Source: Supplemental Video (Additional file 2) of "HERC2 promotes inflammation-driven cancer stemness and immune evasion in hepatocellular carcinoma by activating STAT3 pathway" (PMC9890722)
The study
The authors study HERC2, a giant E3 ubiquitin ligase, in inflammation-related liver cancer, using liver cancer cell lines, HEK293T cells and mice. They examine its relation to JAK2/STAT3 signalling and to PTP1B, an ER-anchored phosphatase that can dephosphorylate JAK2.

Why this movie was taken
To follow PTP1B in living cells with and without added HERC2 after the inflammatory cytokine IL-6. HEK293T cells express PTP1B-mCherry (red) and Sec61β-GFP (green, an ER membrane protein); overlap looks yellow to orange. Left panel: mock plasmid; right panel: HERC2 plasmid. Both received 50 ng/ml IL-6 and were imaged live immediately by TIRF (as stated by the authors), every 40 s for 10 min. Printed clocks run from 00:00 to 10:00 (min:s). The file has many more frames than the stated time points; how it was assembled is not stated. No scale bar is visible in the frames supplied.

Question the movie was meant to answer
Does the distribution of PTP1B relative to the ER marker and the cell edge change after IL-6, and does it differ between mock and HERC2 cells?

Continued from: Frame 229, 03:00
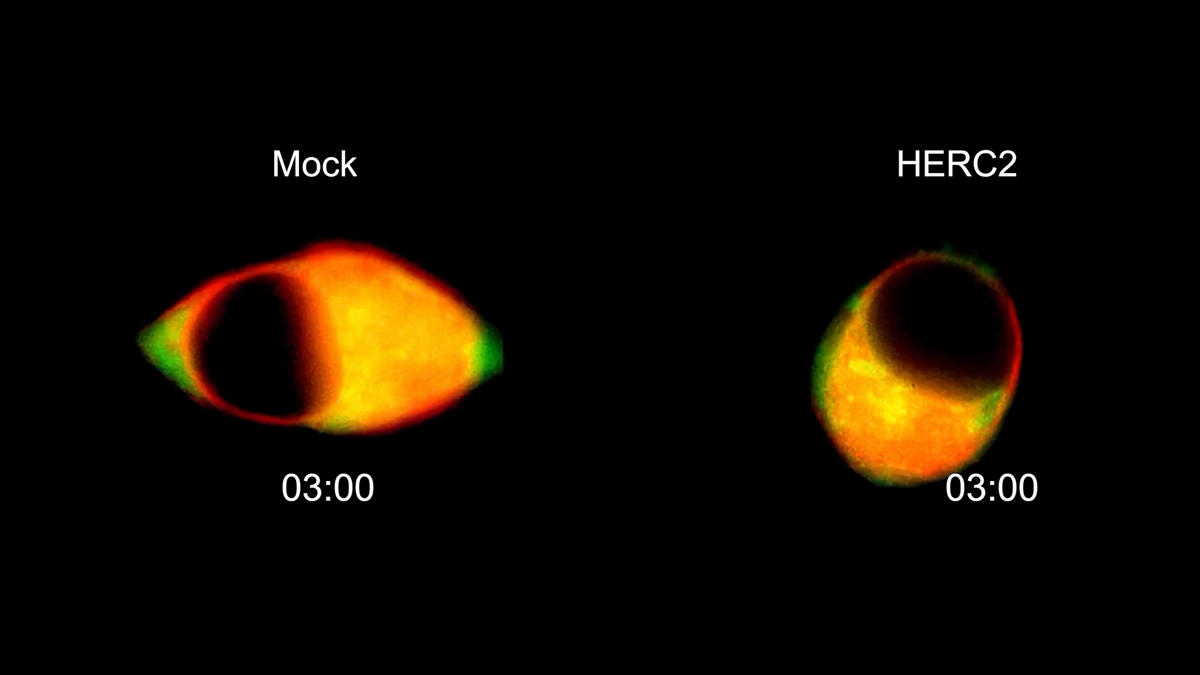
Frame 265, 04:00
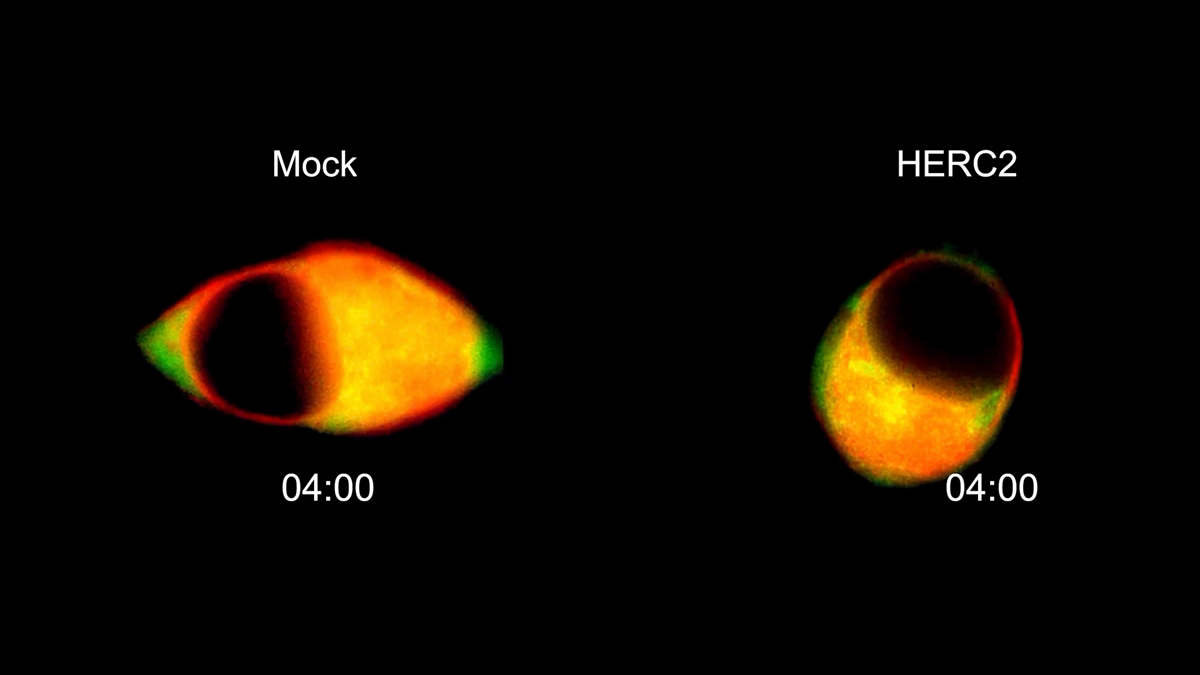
Neither cell has visibly redistributed PTP1B or its ER over this interval. In the HERC2 cell, the streak and compact patch beside the probable nucleus, the small Sec61β-rich wedge where cytoplasm meets the rim, and the PTP1B-weighted rim beyond the nucleus all stay in place. The mock cell keeps its PTP1B-weighted border and Sec61β-dominated tips. Since these fine ER patterns shifted at every earlier sample, this is most likely the last image held while the clock changed, not the ER coming to rest. The clock now reads 04:00, where six 40 s steps would end, which supports placing the last rearrangement at about 4 min.

In other cells, IL-6 usually activates JAKs and STAT3 within minutes, and added PTP1B makes cells less sensitive to IL-6 (PMC10267100). If signalling began here, it did so without PTP1B enrichment along the whole edge of either cell. The one local gain is the HERC2 rim beyond the nucleus, now roughly 30% brighter than at the start. Small ER contacts with the plasma membrane could still bring PTP1B to JAK2, but they would not be resolved here.

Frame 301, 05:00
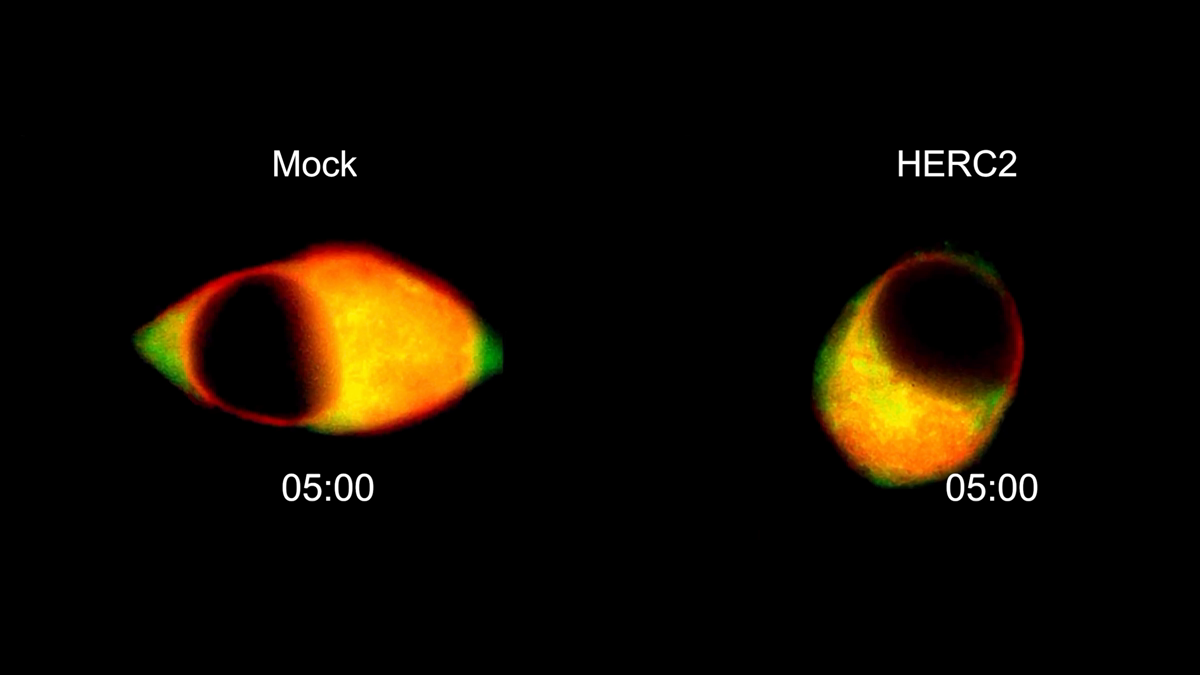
The HERC2 cell's ER swings back toward Sec61β, and its PTP1B-weighted rim beyond the nucleus dims to slightly below its starting level. Sec61β gains weight in the cytoplasm between nucleus and flank and around the compact patch. The old streak now lies among faint strands. PTP1B still weighs more in the cytoplasm farthest from the nucleus.

Because Sec61β recovers, GFP fading cannot explain its broad drop at 4:00. Reversible ER movement or changes in focus or cell height are more likely. The rim gain seen at the last two samples was equally reversible.

The mock cell's cytoplasm also tilts modestly toward Sec61β near the nucleus, while mixed signal spreads into its nuclear-side tip, which lengthens slightly, and its PTP1B-weighted border persists. The shared direction argues against a HERC2-specific effect, although one cell each cannot exclude it. The single step is probably the 4:40 sample, held as the clock reached 05:00, so neither edge shows sustained PTP1B recruitment so far.

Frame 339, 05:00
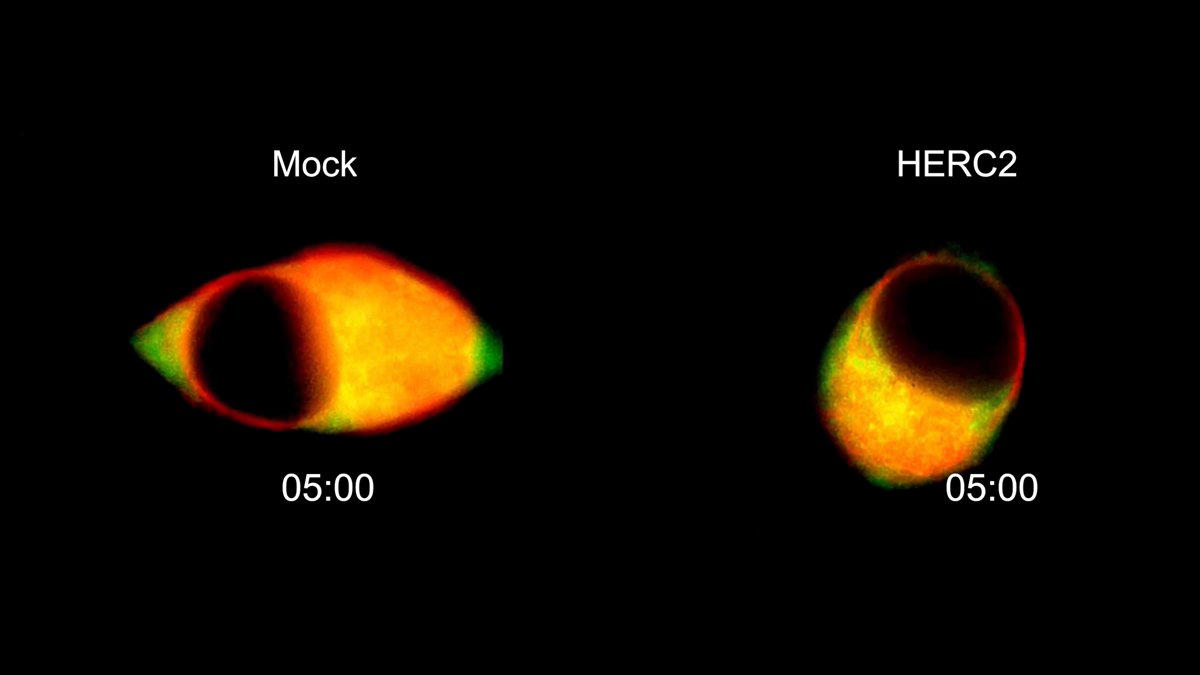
The HERC2 cell's ER swings back toward PTP1B, and its PTP1B-weighted rim beyond the nucleus strengthens, reversing the dimming at the last sample. The cytoplasm loses part of its Sec61β excess, while the streak beside the nucleus and the compact patch keep their places. The Sec61β-rich wedge near the rim broadens, with a PTP1B-containing strand along its outer side. The whole cell again shifts slightly away from the flank, as it did near 4:00 when PTP1B also gained weight. This pairing suggests that cell position, height or focus helps set the apparent balance.

The rim recovers only part of its brightness at 3:20 and 4:00, so this is a repeat of an earlier swing, not progressive edge enrichment. It also lies where nuclear envelope, thin ER and plasma membrane cannot be separated.

The mock cell's cytoplasm likewise loses some Sec61β beside the nucleus, with its border retained, so the direction is shared rather than HERC2-specific. Its nuclear-side tip lengthens slightly again, still led by Sec61β. This single step is probably the 5:20 sample.

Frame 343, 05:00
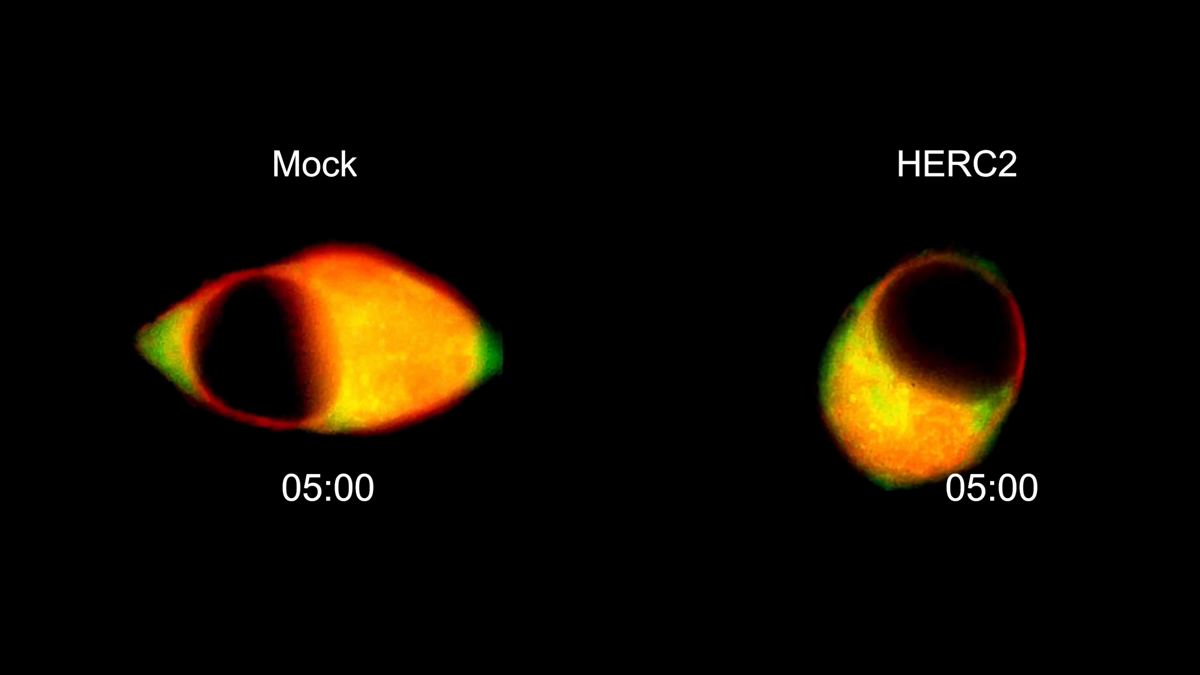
The mock cell's PTP1B reaches the very end of its nuclear-side tip. Until now Sec61β led this tip, with PTP1B lagging behind; here the Sec61β-bearing end draws back slightly, mixed ER signal extends further forward, and PTP1B outweighs Sec61β in the outermost sliver. A small local retraction combined with ER carrying more PTP1B into this thin region could produce it. It is a small change at one place, and the rest of the PTP1B-weighted border persists as before.

The HERC2 cell's ER tilts back toward Sec61β, but its PTP1B-weighted rim beyond the nucleus stays distinct along its outer stretch. Sec61β gains weight in the compact patch and in the cytoplasm between nucleus and flank, and the wedge near the rim enlarges. The cell outline barely moves this time, so the link I drew between cell shifts and PTP1B balance is weaker; ER sliding or a height or focus change could act without one. The rim did not dim with this swing, as it did near 4:40, so it may vary partly independently of the cytoplasm, but it remains too local to show recruitment to JAK2. This is probably the 6:00 sample, under a lagging clock.

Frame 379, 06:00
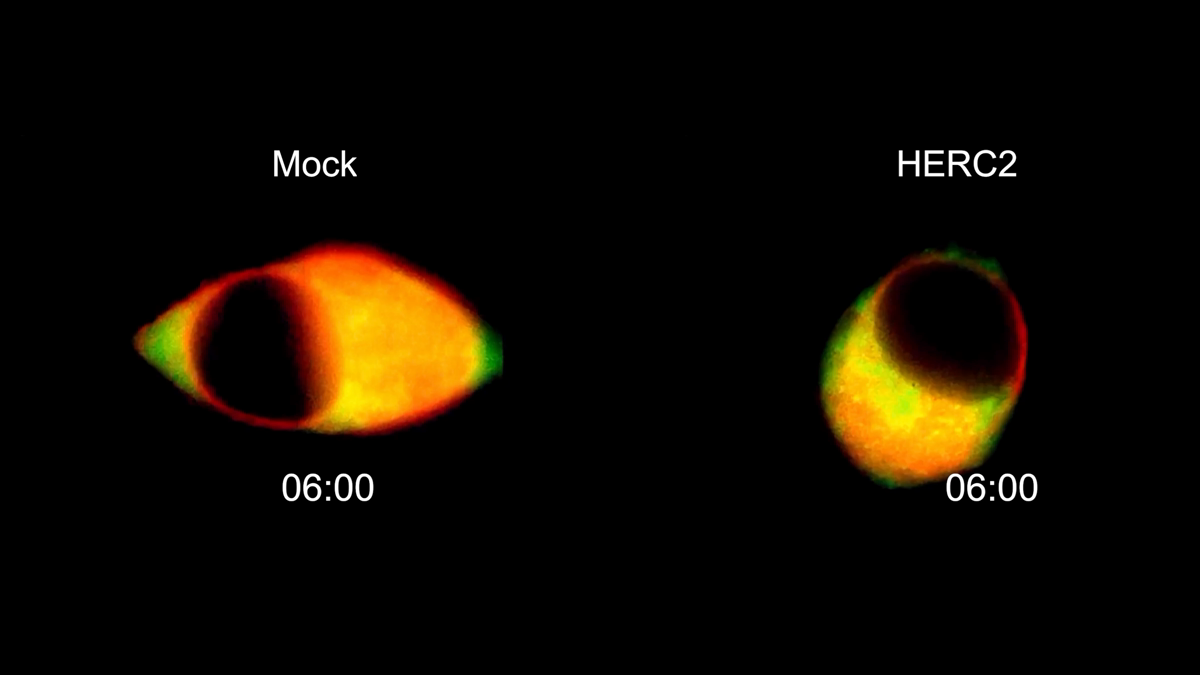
The mock cell's nuclear-side tip re-extends, and its apex is now a small PTP1B-rich, Sec61β-poor cap lying outside the Sec61β-weighted zone. PTP1B there outweighs Sec61β about twofold, a second rise in a row, so this is the first edge change to build from one sample to the next. ER–plasma membrane contact or a growing protrusion could hold PTP1B there, but no membrane marker tells them apart. The rest of the border and the cytoplasm barely change.

The HERC2 cell's ER moves further toward Sec61β, for a second sample running. The Sec61β-rich patch condenses into a brighter focus near the nucleus, where PTP1B falls, so ER content probably differs locally. Sec61β also gains in the cytoplasm farther away, which had leaned toward PTP1B, and the wedge by the rim becomes more mixed. The rim beyond the nucleus strengthens and thickens modestly, without spreading around the edge. The cell bulges slightly on that side while its flank stays put. The image is softer at this sample, so focus or cell height could contribute.

The two cells now differ in direction, but the HERC2 swings are reversible and do not establish a HERC2 effect. This is probably the 6:40 sample.

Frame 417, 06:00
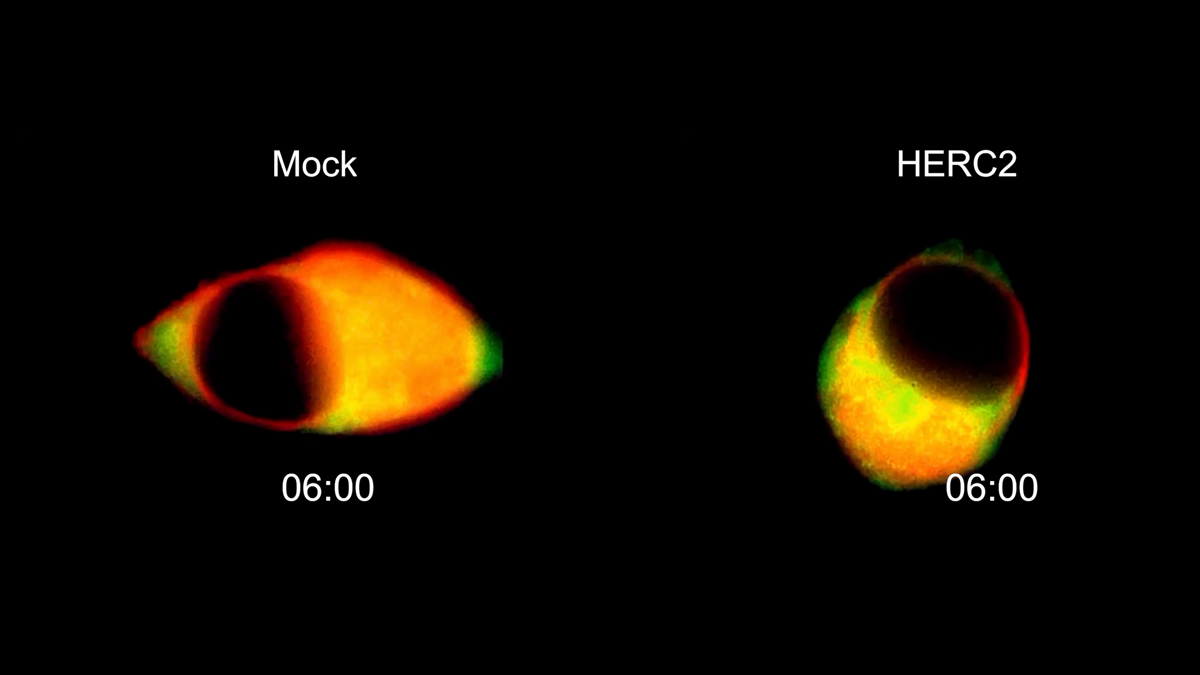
The mock cell's PTP1B-rich cap enlarges at the apex of its nuclear-side tip, as Sec61β withdraws from the end. PTP1B now fills the outermost part almost alone, and only about a sixth of the whole tip remains Sec61β-dominated, down from a third. The gain has persisted and grown over three samples at one place, which makes transient ER sliding alone a weaker explanation. PTP1B held near the plasma membrane, or Sec61β-poor ER entering a small protrusion, would both fit. The rest of the border is unchanged, and Sec61β dips slightly in the main cytoplasm.

The HERC2 cell changes much less. The enlarged compact patch, the streak beside the nucleus and the flank all keep the arrangement of the last sample. These landmarks recur in the same places, so they are probably standing ER sheets or thicker membrane regions, not new compartments formed by IL-6. PTP1B strengthens only locally where the rim meets the cytoplasm, while the dark nuclear region widens a little and the cell keeps its width. No comparable cap forms on this cell.

The cells thus differ again, still only one cell each. My count makes this about 7:20, later than whole-minute rounding of 06:00 allows, so exact sample times are uncertain.

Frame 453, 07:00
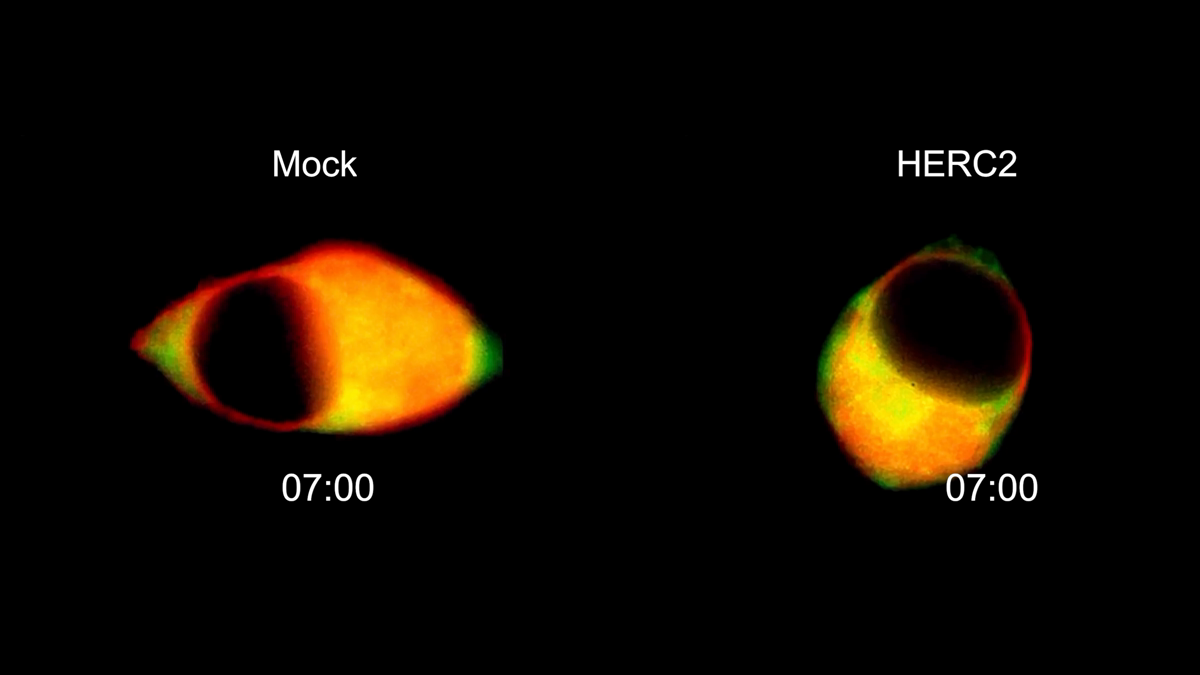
The HERC2 cell's ER reverses its gathering of Sec61β near the nucleus, and its PTP1B-weighted rim dims instead of building up. The compact patch loses its Sec61β-rich core and blurs into mixed signal, the streak breaks up, and the wedge by the rim shrinks to a smaller Sec61β-rich spot. Cytoplasm farther from the nucleus leans toward PTP1B again, and a PTP1B-containing strand reappears just inside the flank.

The rim weakens while the cytoplasm gains PTP1B weight, so the two vary partly independently. The rim's last strengthening was therefore brief, not sustained recruitment toward JAK2. ER sheets dispersing or leaving the imaged layer probably explain most of this.

The mock cell behaves differently at its edge: the PTP1B-rich cap on the nuclear-side tip is retained, and the tip extends slightly with PTP1B at its front and Sec61β still held back from the apex. Elsewhere its border is unchanged. One cell thus keeps a local PTP1B gain while the other loses its own, which is compatible with HERC2 limiting PTP1B at the edge but far from proof, since the two cells also differ in shape and expression. The image changed in one step after the clock reached 07:00; counting samples puts it near 8:00.

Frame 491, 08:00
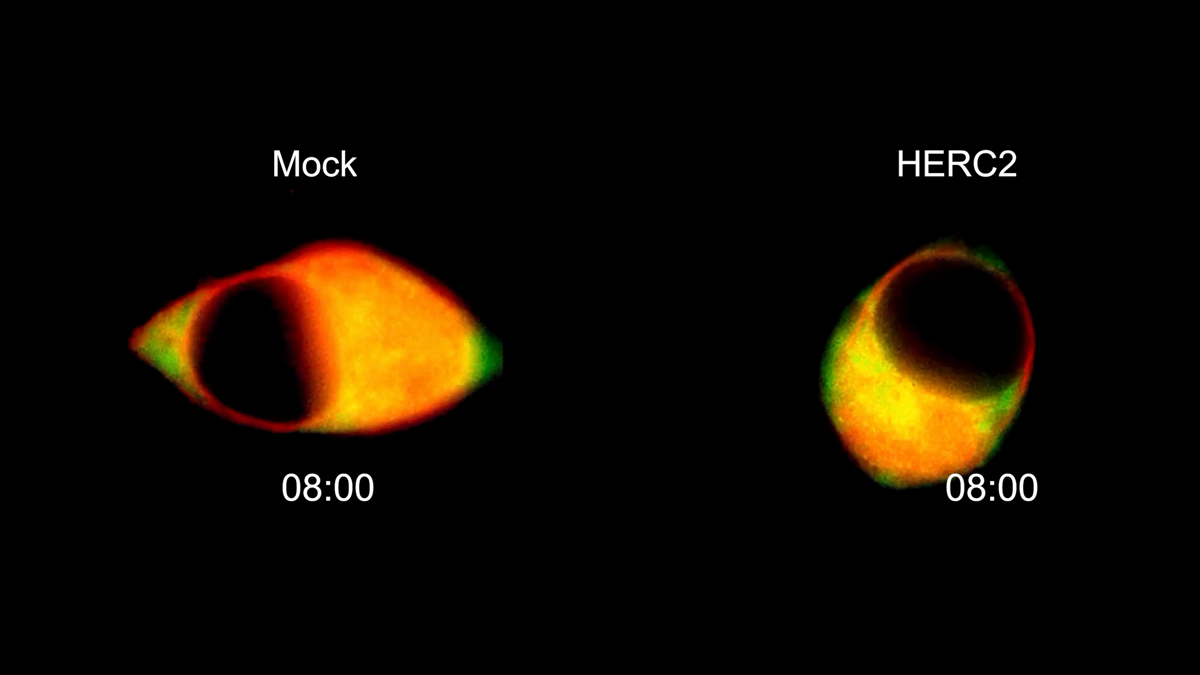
The HERC2 cell's ER loses its last Sec61β-rich patch, and its PTP1B-weighted rim beside the cytoplasm dims again. The compact patch beside the probable nucleus becomes evenly mixed, while the wedge near the rim enlarges, so its last shrinkage was temporary. PTP1B instead gains along another arc of the nucleus, toward the flank, and the Sec61β fringe beyond the nucleus fades. The stronger PTP1B thus moves from one side of the nucleus to another rather than building up along the edge.

In the mock cell, the PTP1B-rich cap on the nuclear-side tip persists, although Sec61β moves a little closer to it, and the tip extends slightly. Sec61β recedes in the cytoplasm beside the nucleus, and the border is retained.

These opposite local changes fit ER membrane shifting through the imaged layer better than uniform GFP fading, although focus could contribute, especially as the HERC2 cell and its nucleus again move slightly away from the flank. The cap is now the one edge change in either cell that has outlasted several samples. The image was held until after the clock reached 08:00, so the earlier stillness is not ER at rest.

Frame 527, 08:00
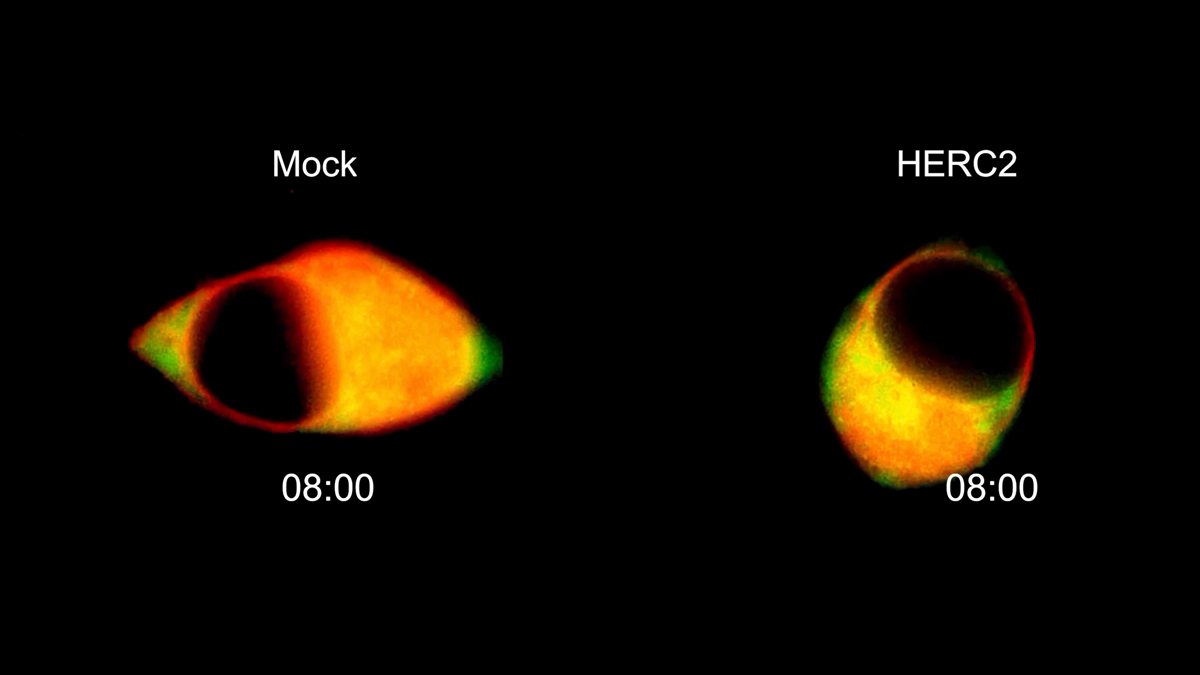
Neither cell has redistributed PTP1B or its ER over this interval. The mock cell keeps its PTP1B-weighted border, the PTP1B-rich cap at the apex of its mixed nuclear-side tip and its Sec61β-rich far tip. The HERC2 cell keeps its mixed patch beside the probable nucleus, the Sec61β-rich wedge and the PTP1B-weighted rim. Because even the fine cytoplasmic mottling stays in place, this is most likely the last sample still held under the 08:00 clock, not ER at rest, so it adds no new evidence about the response to IL-6.

By this sample, then, neither cell shows PTP1B enrichment around its whole edge, but the mock cell has held a local gain at one apex for several samples, and the HERC2 rim has come and gone. Lack of a wider build-up does not exclude PTP1B acting on JAK2: a phosphatase can dephosphorylate its target in brief encounters without accumulating there. Samples 40 s apart would also miss short-lived ER contacts with the plasma membrane, and these images would need to separate the two membranes to identify them.

